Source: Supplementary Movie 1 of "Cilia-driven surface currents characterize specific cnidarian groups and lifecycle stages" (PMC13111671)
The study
The authors put fluorescent microbeads on live cnidarians from many groups (such as corals, sea anemones, hydrozoans and jellyfish polyps or medusae), film the beads and compare their paths between species and life stages.

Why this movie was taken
It collects example recordings from several species, shown one after another, with text cards and species names printed in the frames; the last is labelled Hydractinia. The full species list is not given in the caption. Animals were not genetically labelled. The beads are inert tracers, 1-5 µm or 63-75 µm wide (only the smaller size for very small animals, including Hydractinia), released from a pipette 1-5 mm above the animal in still seawater. They were made nearly neutrally buoyant, sinking at less than 1 cm per min. Filming was under white light or a fluorescence stereomicroscope, at 24 frames per second; original recordings lasted 3-5 min. No clock or scale bar is known for this edited file, and playback speed is not stated.

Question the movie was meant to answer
In each animal, do beads near the body surface move in a directed way, and if so, along what paths?

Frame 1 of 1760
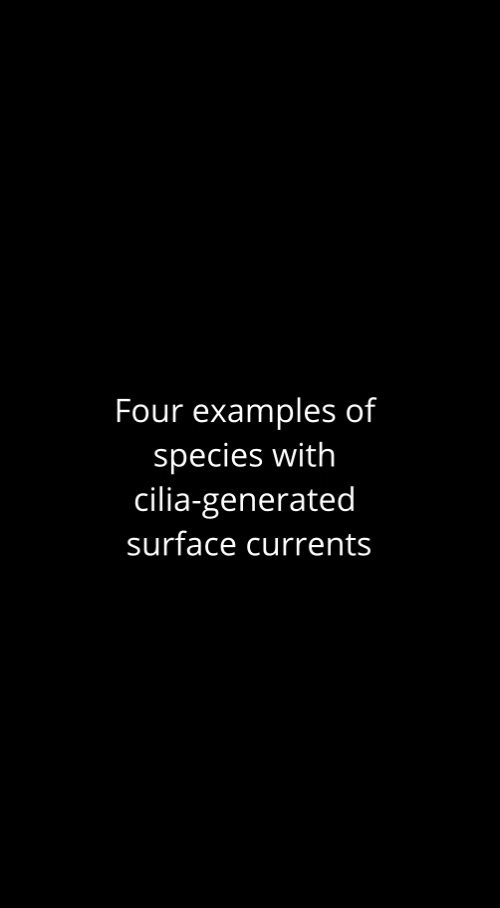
The system is the outer skin of living cnidarians, a single-layered epidermis in contact with seawater. In many cnidarians, as known from other work, epidermal cells each carry a motile cilium whose axoneme is bent by dynein motors. At this scale viscosity dominates, so water moves steadily only if each cilium beats asymmetrically and neighbours share a beat direction, usually set by the orientation of their basal bodies. Such a sheet drags along a thin layer of water, and in corals and anemones these currents can clear sediment, move mucus and food, and thin the boundary layer that limits oxygen and nutrient exchange.

The inert beads test this by reporting where the water goes. Ciliary transport should carry them along continuous, repeatable paths close to the tissue, whereas sinking, drift from the pipette, muscle contraction or tentacle bending should give downward, fading or jerky motion. Bead paths alone do not show the cilia themselves.

No animal or bead is in view yet, so the system's state cannot be read. The opening card announces four species with "cilia-generated surface currents"; that is the authors' conclusion, which the coming bead paths can support. The wording suggests that species lacking such currents may follow for contrast.

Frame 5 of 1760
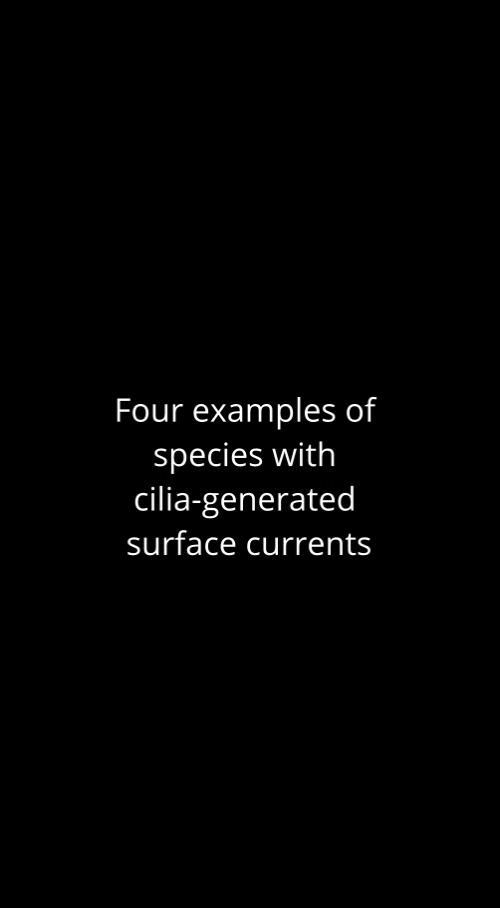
No animal or bead has appeared yet; the opening card is still showing, so these frames say nothing about how any epidermis is moving water. The stillness belongs to the edited title, and should not be read as a quiet or unciliated surface. The claim that cilia drive currents in the four coming species therefore remains to be tested against the bead paths.

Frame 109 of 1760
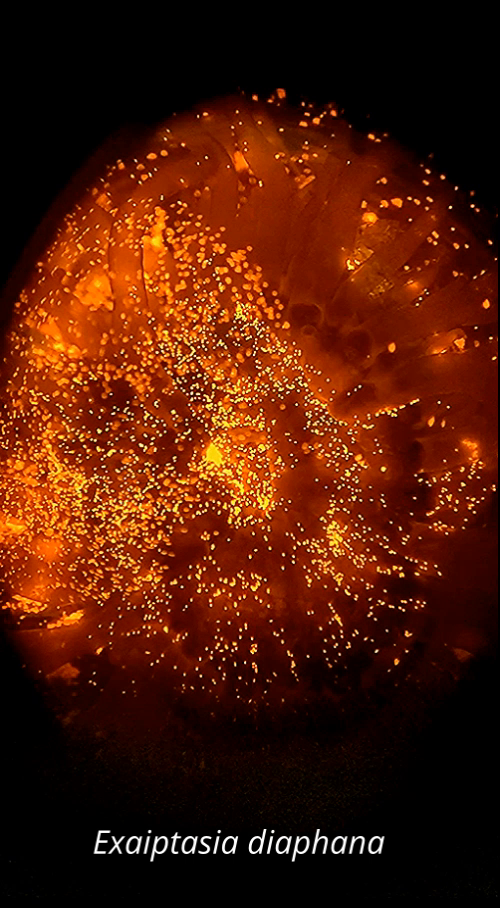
The first animal is *Exaiptasia diaphana*, a small sea anemone, apparently seen mouth-side up: its tentacles radiate around a central oral disc, and the mouth probably lies near the middle. Beads are spread widely over the disc and tentacle bases, so this surface has been seeded with tracer, but one view cannot show which way the epidermis is moving water. Their uneven density, heavier on one side and sparse over some tentacles, could reflect transport or simply where the pipette released them.

Most beads remain separate, while some gather in clumps, including a bright one near the centre. Mucus may be binding these; in other anemones and corals, cilia carry mucus-trapped particles toward the mouth for feeding or outward for cleaning. Sharp and blurred beads lie at different depths, so some may be riding in water above the skin. Shared, sustained paths across disc and tentacles would support coordinated ciliary beating; settling alone would not produce them.

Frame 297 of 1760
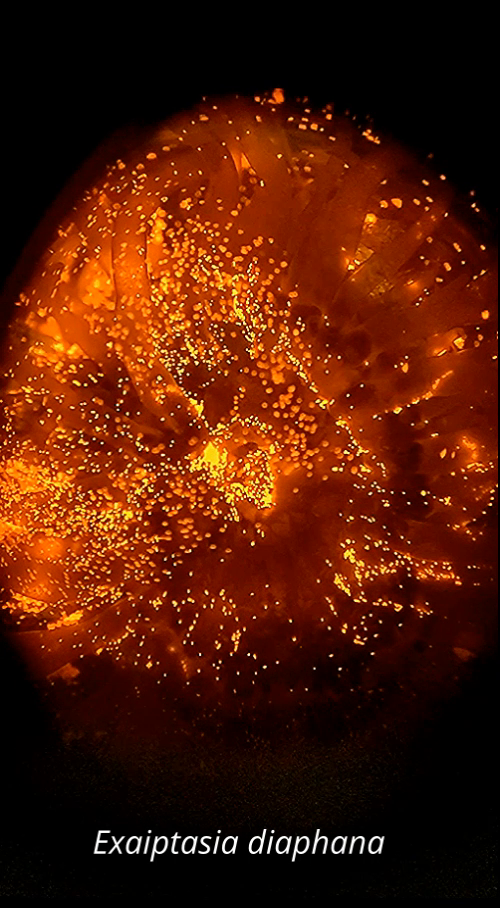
The anemone's oral disc is sweeping its surface outward. Sharp beads leave the skin around the mouth along radial paths in nearly every direction, so a bare zone opens beside the mouth, most clearly on the lower side. Outside that zone most of them speed up toward the disc margin, and many run on between and along the tentacles. On the opposite flank, scattered beads condense into a narrow line near the tentacle bases, where they are largely held, and others gather into strands there. Headings that fan out from one centre fit epidermal cilia beating away from the mouth, with local barriers or mucus stopping some beads at the margin. Uniform sinking or a single drift would not explain them.

The raised mouth region behaves differently: its dense clump stays put, so mucus may hold it or lip cilia may oppose the outward flow. Beside it, beads also collect at the near-mouth end of what is probably a tentacle lying over the disc; in other anemones, tentacle cilia often beat tipward.

Blurred beads, probably above the skin, glide toward the mouth from the crowded flank, while others leave it on the far side with nearly the same heading. That looks more like water drifting across the disc than a ring of return flow, although inflow on the first side could contribute. No bead is clearly seen being swallowed.

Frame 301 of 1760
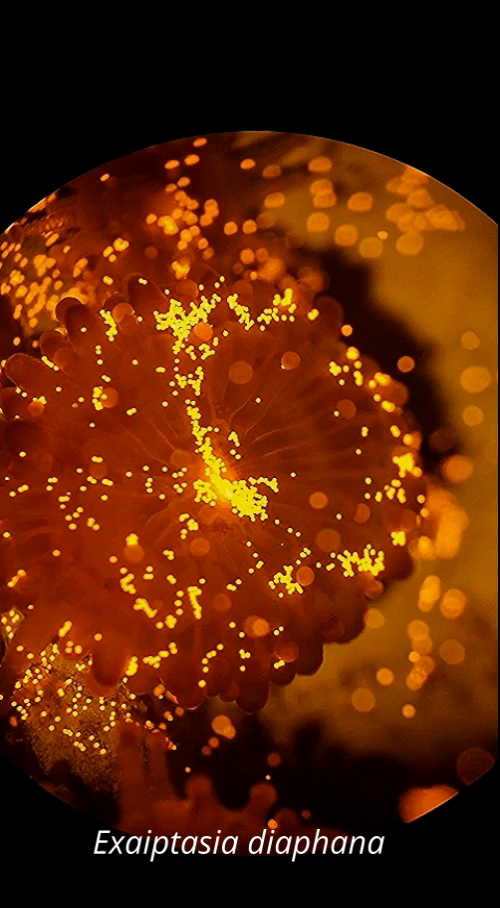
A different animal is now in view, so the beads' sudden rearrangement comes from a cut between recordings, not from faster transport by the anemone. Its broad disc, with fine radial lines that are probably the mesenteries showing through and a scalloped rim of short, blunt tentacles, does not fit the long, tapering tentacles of *Exaiptasia*. The printed name has probably carried over from the last clip; a zoanthid or corallimorph is my guess.

This disc already carries its beads unevenly: they are packed at the centre, probably on or around the mouth, in a narrow trail from there toward one margin, and in clusters just inside the tentacles. Ciliary flow could have gathered them, with mucus holding them together, but uneven release could also have placed them there. One view cannot tell whether the trail runs inward or outward. Large blurred beads over the disc are probably suspended above the skin and still available to report flow.

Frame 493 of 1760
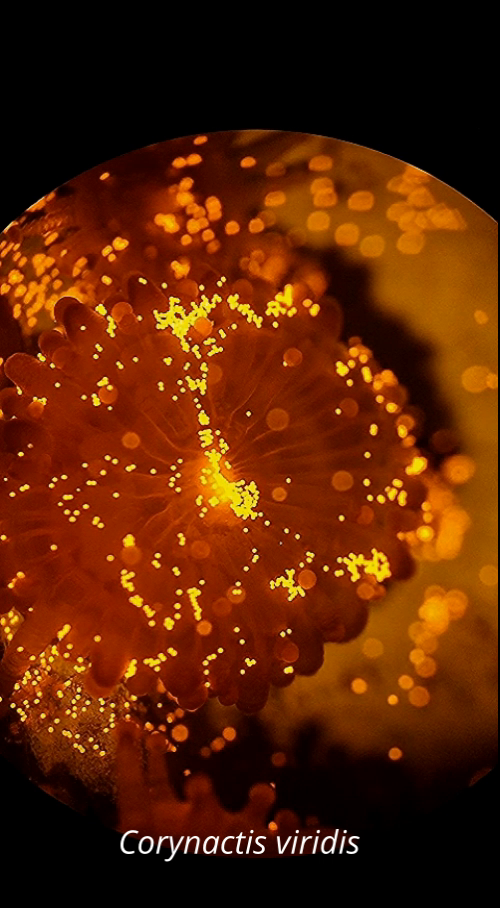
*Corynactis viridis* is slowly gathering beads toward its mouth, the opposite of the outward sweep over *Exaiptasia*'s disc. The printed name supports the earlier corallimorph guess. The trail from the margin thins near its inner end, stray beads close in on the mouth from several sides of the disc, and the central mass loses its spread edge and becomes a narrower clump. Convergence from opposite sides fits inward-beating epidermal cilia and not one sideways drift; they may be feeding mucus-bound particles into the pharynx, though no bead is clearly seen being swallowed. The disc outline stays nearly fixed, so a large contraction is unlikely, but slight puckering of the lips could also tighten the clump.

The pull acts mainly on the inner half of the disc. Clusters just inside the tentacles hardly move, so mucus or adhesion may hold them, or cilia there may be weaker. Above the skin, several of the most blurred beads move away from the mouth in different directions, while others pass sideways and one in better focus glides inward. Water drawn in along the skin may therefore rise and spread outward higher up, although drift in the dish could produce part of this. Any inward pull is confined to a thin layer near the epidermis.

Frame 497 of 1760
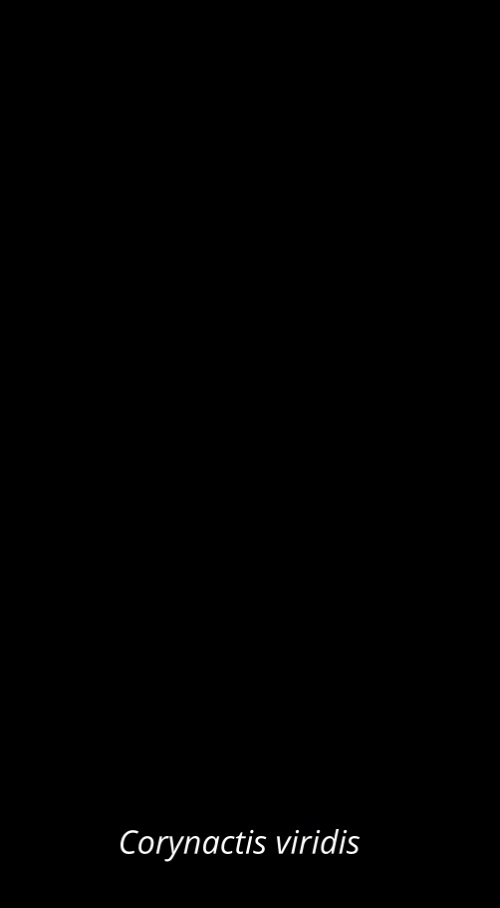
The *Corynactis* recording has ended in a cut to black, so nothing here reports on its epidermis: the beads were not swallowed or swept away, and the lingering name belongs to the finished clip.

The last view leaves the polyp with its dense bead clump still at the mouth and other clusters still parked just inside the tentacles. Inward transport was therefore incomplete when filming stopped, and whether the pharynx later took in the clump or the animal shed it is unknown. Weak ciliary flow near the margin, or mucus anchoring the beads there, could each explain the leftovers.

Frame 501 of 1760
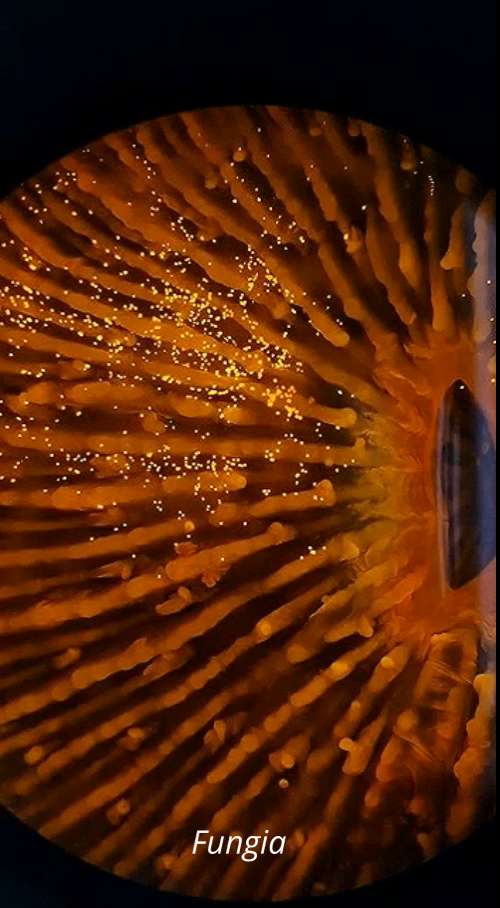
The surface is now that of *Fungia*, a mushroom coral whose disc is usually one large polyp, with living tissue draped over radial skeletal septa. The septa converge on a dark slit that is probably the mouth, partly cut off by the edge of the view. Beads lie on the ridges and in the grooves between them, densest on one flank partway out, while the tissue next to the mouth is nearly bare.

That bare zone could mean outward ciliary sweeping, as known for sediment cleaning in mushroom corals, or simply that the pipette released beads farther out. Beads and tissue hardly move over these few frames, too short a span to give a direction. Sustained paths should show whether the epidermis drives beads toward the margin or the mouth, and whether ridges and grooves carry them differently.

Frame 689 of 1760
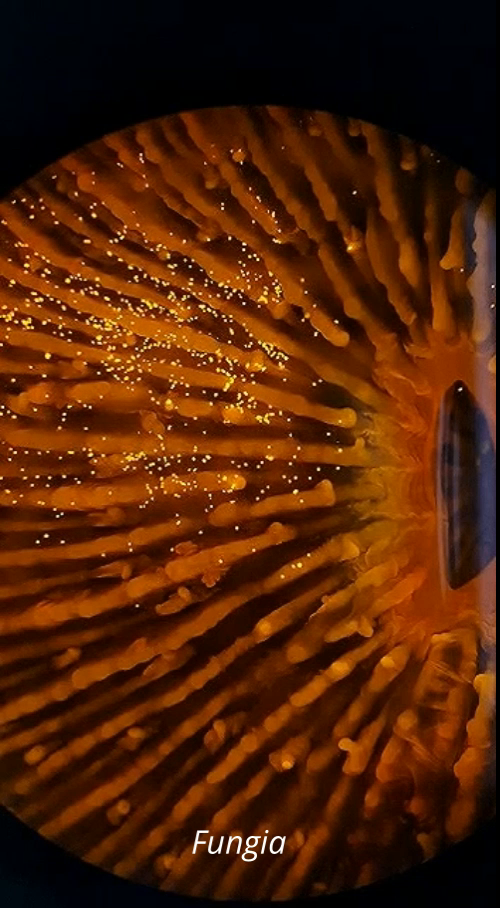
The *Fungia* epidermis is sweeping beads outward, away from the mouth. Across the dense patch, most beads travel along the septa toward the margin, while the tissue around the mouth stays bare and receives no bead stream. Their headings fan out with the septa: beads in each sector follow their own radius instead of sharing one direction. This fits cilia beating toward the margin better than a single sideways drift, although nearly all beads lie on one flank and the other half of the disc remains untested. The flow is steady but modest, typically carrying a bead less than a tenth of the way from the mouth to the edge of the view in this interval.

The septal ridges keep their shape and place, so swelling or contraction is not carrying the beads. Transport is not perfectly smooth: some beads linger in small clumps, perhaps held by mucus, and others curl back briefly before rejoining the outward movement. Such curls could be small eddies over the relief; in another coral, *Porites*, beating cilia set up vortices just above the tissue (PMC7200650). Beads lie over both ridges and grooves, with no clear difference in transport. In mushroom corals generally, outward flow helps shed sediment, which this sweep could serve.

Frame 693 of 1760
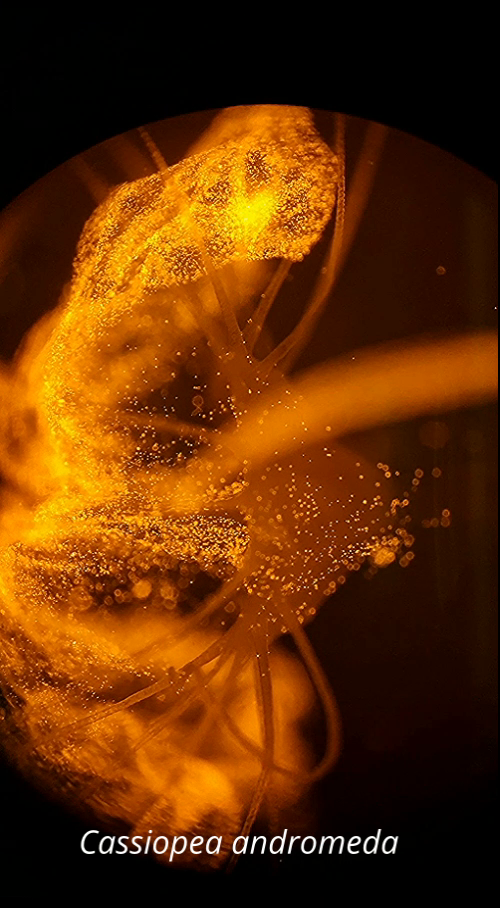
The animal is now *Cassiopea andromeda*, the upside-down jellyfish, so the new bead pattern owes nothing to *Fungia*'s outward sweep. Slender tentacles spring in groups from the edges of a translucent body, which points to the polyp stage, since *Cassiopea* medusae lack marginal tentacles. This matters because a medusa moves water mainly by pulsing its bell, whereas a polyp's steady surface flow would have to come largely from cilia.

Separate beads are scattered over the polyp's body, a clump sits at its tapered outer end, and a few lie along the tentacles. The clump could be mucus-bound material being shed or carried along the edge, or simply beads caught there. Far denser beads fill a band and fold-like sheets beyond the tentacle-bearing edge. They could be settled on something behind the polyp, bound in mucus, or suspended in water that has already passed the animal; one view cannot tell.

The few frames since the cut are too short to give a reliable direction. The broad blurred bar could be a tentacle near the lens or the pipette.

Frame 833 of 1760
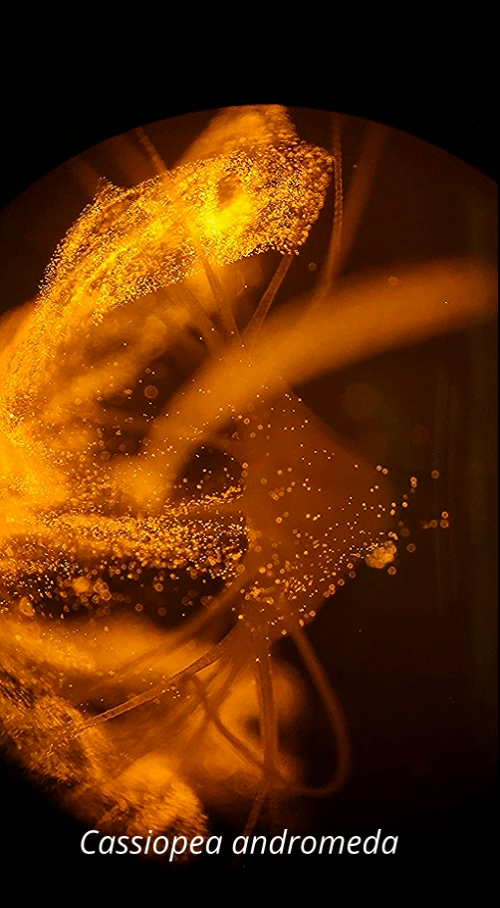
The *Cassiopea* polyp is driving a strong, one-way stream over its body. Beads leave the tapered end, some curving round the clump there, run along the body to the tentacle-bearing edge, and go on as a dense stream into the water beyond. In this interval a moving bead covers nearly half the body's length. The fastest water lies directly beyond the body, with slower flow beside it. A passive obstacle in a drifting current would leave a sluggish wake there, so the polyp itself is probably pushing the water. With no pulsing seen, epidermal cilia beating toward the tentacle ring are the likely motor.

Other beads on the same skin, especially over the upper body, keep their places, as do the clump and a few beads just beyond it; mucus or adhesion probably holds them. Stationary beads here lie over a surface that is moving water. Suspended beads farther out drift in the same direction, toward the polyp, as water drawn in to feed the stream would, though some bulk flow may add to this.

The fold-like sheets are stretching and sliding toward the same outflow as their beads advance, so they are bead-laden water or loose mucus being carried away. The broad blurred bar swings smoothly, so it is most likely a flexible tentacle near the lens, bent slowly by muscle.

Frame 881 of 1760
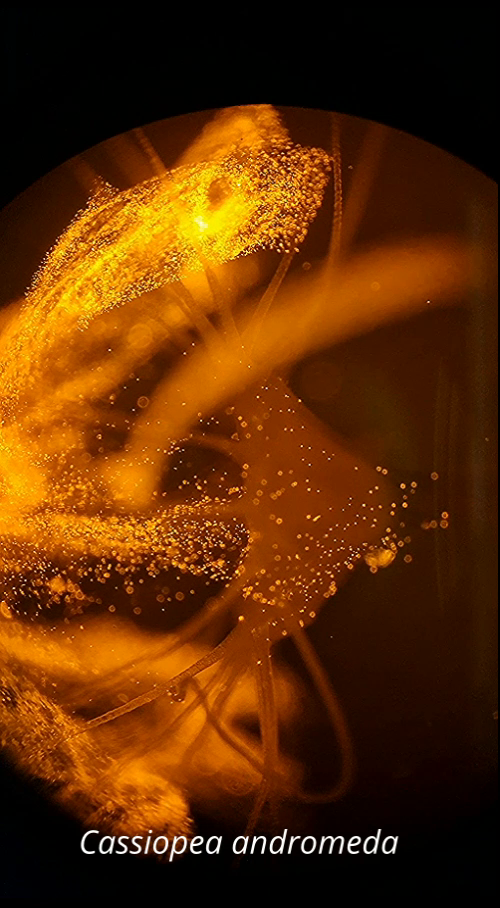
The *Cassiopea* polyp keeps up its stream without a break. Beads still run from the tapered end along the body to the tentacle-bearing edge and on into the water beyond, at almost the same speed and heading as before. A flow this steady fits continuous ciliary beating; muscle strokes would be expected to make it surge and stop.

Many sharp beads keep their spacing on the upper body and along the outer edge, and the end clump stays put while others slip past it, so adhesion or mucus is probably holding them. Off the surface, suspended beads outside the body still glide toward the polyp's tentacle side, as replacement water would, though weak bulk flow could contribute. The stream thins somewhat over the body as fewer beads arrive, which says more about tracer supply than about the cilia.

The near-lens tentacle keeps swinging smoothly, probably by slow muscle action, and uncovers more of the upper body. The swing is much too local to account for the stream. The bead-laden sheets continue to slide and stretch toward the outflow.

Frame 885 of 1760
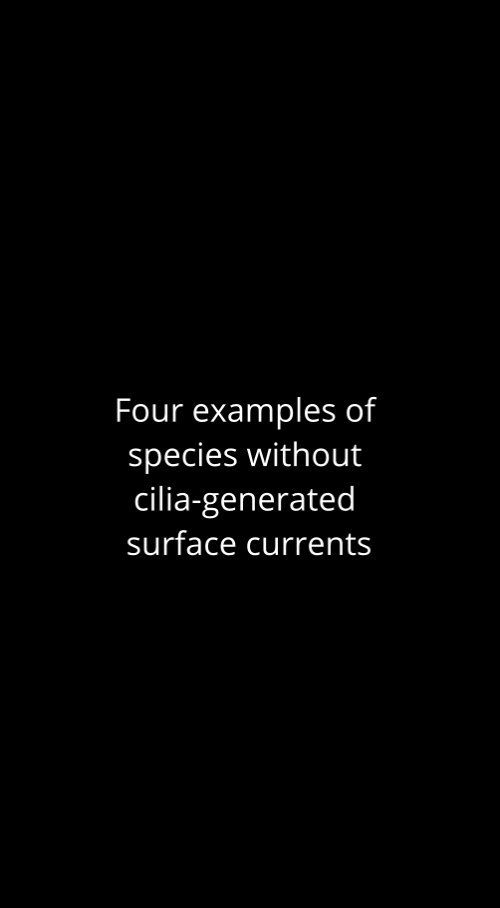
The *Cassiopea* recording has ended, and no living surface is in view, so the vanished beads were not cleared by the polyp. The last view left a steady stream running over its body and out past the tentacles, which agrees with the authors' placing it among their four species with ciliary currents.

The new card announces four species "without cilia-generated surface currents", a claim about water transport and not necessarily about cilia. An epidermis could fail to drive flow because its motile cilia are absent, sparse, inactive or beating without a shared direction, and bead paths cannot tell these apart. If the claim holds, beads should settle, drift with the surrounding water or move only when muscle bends the tissue. Beads stuck in mucus would be weak evidence, since *Cassiopea* held some beads still on the very skin that moved others; freely suspended beads passing close to the skin without being steered along it would be stronger.

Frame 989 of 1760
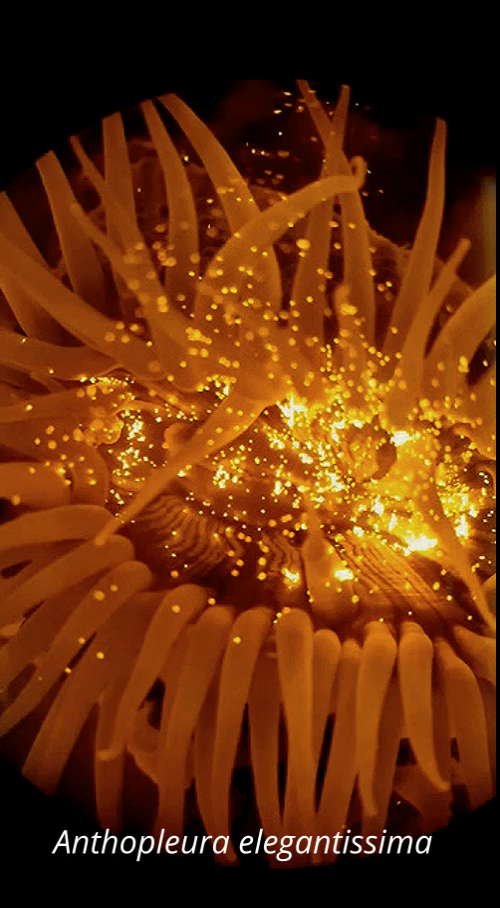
The animal is now *Anthopleura elegantissima*, an intertidal sea anemone and the first of the authors' species without ciliary currents, but a single view cannot yet test that claim. Beads lie thickly over the oral disc and around what is probably the open mouth, while most tentacles on the near side carry few. Ciliary gathering could produce this, but so could release over the centre followed by settling into the sunken disc, with mucus holding the brightest clumps.

The wavy, closely spaced lines on the disc suggest tissue puckered by muscle, so contraction could shift beads without any ciliary flow. Several tentacles arch over the disc, and softer-focused beads around them are probably suspended above the skin.

If this epidermis lacks coordinated transport, the clumps should neither stream outward as in *Exaiptasia* nor converge as in *Corynactis*. On wave-washed shores, external flow and tentacle movements might do much of the water renewal, though that is a guess.

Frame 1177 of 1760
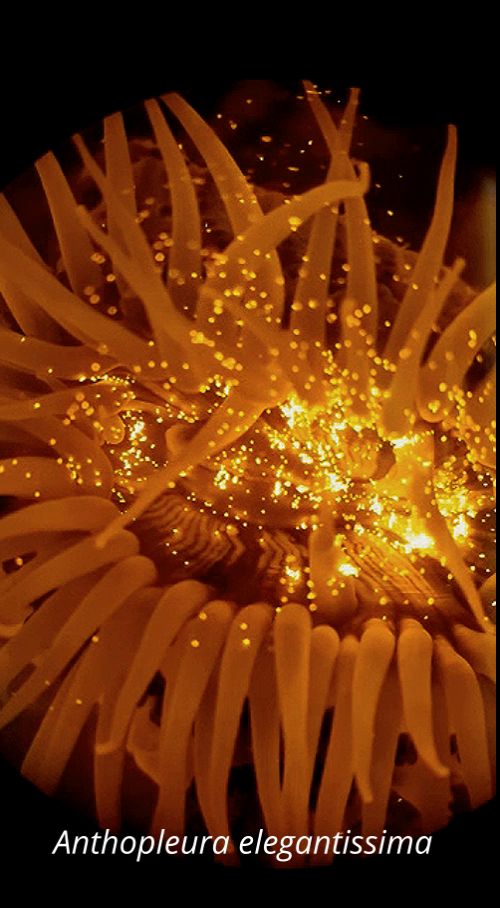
*Anthopleura*'s disc is not sorting its beads. The bright clumps around the mouth and farther out on the disc stay in place, with no zone being swept clear as in *Exaiptasia* and no convergence as in *Corynactis*. This fits an epidermis without coordinated ciliary transport, but mucus or adhesion could hold these beads even over beating cilia.

The suspended beads are the stronger test. Over the near side of the disc, a loose band of softer-focused beads slides steadily past the stationary ones beneath, heading across the disc and toward its margin. More beads beyond the mouth move the same general way, so they approach the mouth on one side and leave it on the other. A ciliated disc should instead spread or gather them around the mouth. Among the far-side tentacles, small groups drift differently, and a few beads over the near-side tentacles move outward. Bulk water crossing the animal, stirred locally by tentacles, is the simplest reading, although slow local flow near the margin cannot be excluded.

Several far-side tentacles lean gradually to one side without twitching, probably through slow muscle action, and could stir nearby water. The puckered disc keeps its pattern, so a large disc contraction is not moving beads here.

